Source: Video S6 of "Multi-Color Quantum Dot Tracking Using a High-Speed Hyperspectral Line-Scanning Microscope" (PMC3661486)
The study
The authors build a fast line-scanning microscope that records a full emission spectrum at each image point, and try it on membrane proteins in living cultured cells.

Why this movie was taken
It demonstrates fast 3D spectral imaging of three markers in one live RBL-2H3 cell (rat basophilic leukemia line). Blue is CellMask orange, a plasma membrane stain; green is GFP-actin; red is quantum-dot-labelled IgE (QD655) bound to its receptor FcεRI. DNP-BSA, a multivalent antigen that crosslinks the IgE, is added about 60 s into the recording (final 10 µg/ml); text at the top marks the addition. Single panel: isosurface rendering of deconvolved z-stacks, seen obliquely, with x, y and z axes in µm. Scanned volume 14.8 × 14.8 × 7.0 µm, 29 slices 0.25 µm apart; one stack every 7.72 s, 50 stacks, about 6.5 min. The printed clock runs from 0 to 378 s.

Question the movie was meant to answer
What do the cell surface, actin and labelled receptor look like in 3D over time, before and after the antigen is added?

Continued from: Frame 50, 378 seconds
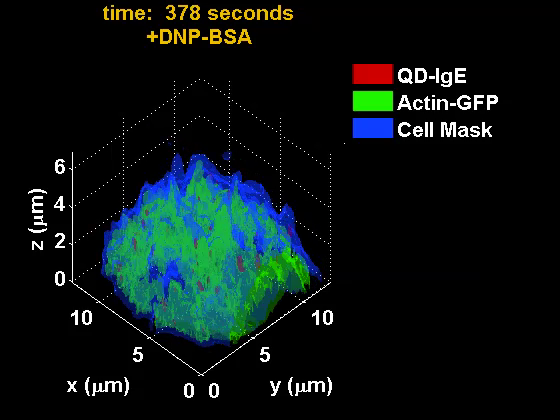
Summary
In RBL-2H3 mast cells, IgE sits in FcεRI receptors. In earlier work, multivalent antigen crosslinks them and triggers Lyn and Syk signalling, actin assembly, receptor internalization, and cell ruffling and spreading (PMC4133723). Here the cell is a dome 5–6 µm tall, with GFP-actin forming a ridged cortex beneath CellMask-stained membrane and QD-IgE scattered in separate spots. Before antigen (0–54 s), the cell already changes small peaks, a flank furrow and actin gaps between stacks, and raises one receptor-tipped peak that lasts into 69 s. DNP-BSA is present by 62 s, but until about 170 s folding barely exceeds that baseline. A flap about 2 µm high stands at the cut-side edge at 185 s. From 193 s the upper outline stays about half a micrometre higher. Larger, often actin-filled folds follow at the summit (239–255 s), far shoulder (263–270 s) and left of the summit (293–355 s), most lasting tens of seconds. Actin polymerization probably raises them. QD-IgE stays dispersed, repeatedly sparse then richer, but typical late stacks show about half as many spots as before antigen. At 378 s several folds stand together.

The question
Partly. The movie clearly shows the three components in 3D: membrane as a shell, actin as a cortex and fold cores, and receptor as dispersed spots (0 s). It also shows their arrangement persisting while folds turn over (124, 232, 317, 378 s). After antigen, more and larger folds appear and the upper cell rises, consistent with ruffling and spreading (185, 193 onward, 239–255, 263–270, 347–355 s). It does not establish that antigen caused them: the baseline is about a minute, and there is one cell and no no-antigen control. Receptor slowing and small clusters are unresolved, because stacks are 8 s apart, dots blink and surfaces are thresholded. The lower late spot count fits some internalization, but weaker detection or hidden spots would look the same.

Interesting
1. Large folds recur at the far cut-side edge (185, 232, 263, 324 s) and left of the summit (293–355 s). Local Rac or Arp2/3 activity could make these favoured sites. Moderate confidence, since the edge abuts the face where the scanned volume slices the cell. Test: whole-cell imaging with a Rac biosensor and an Arp2/3 inhibitor.

2. One membrane spike appears before a visible actin core (232 then 239 s), whereas the 263 and 293 s spikes already contain actin when first seen at full height. Membrane might sometimes protrude first, or early actin may be too sparse to render. Low confidence. Test: faster imaging with a brighter actin probe, raw intensities and latrunculin.

3. Near-left actin gaps open and close repeatedly, before and after antigen, often over visible membrane, with no link to the QD-IgE count. In other work, activated RBL cells open holes of about 1 µm in the basal cortex where they secrete, and those stay open (PMC6405992); these gaps predate antigen and keep closing, so they are probably different. The cortex there may be locally thin. Low to moderate confidence, since membrane shares a hole at 23, 108, 247, 332 and 363 s, implicating weak signal. Test: raw intensity ratios, several thresholds and a second actin marker.

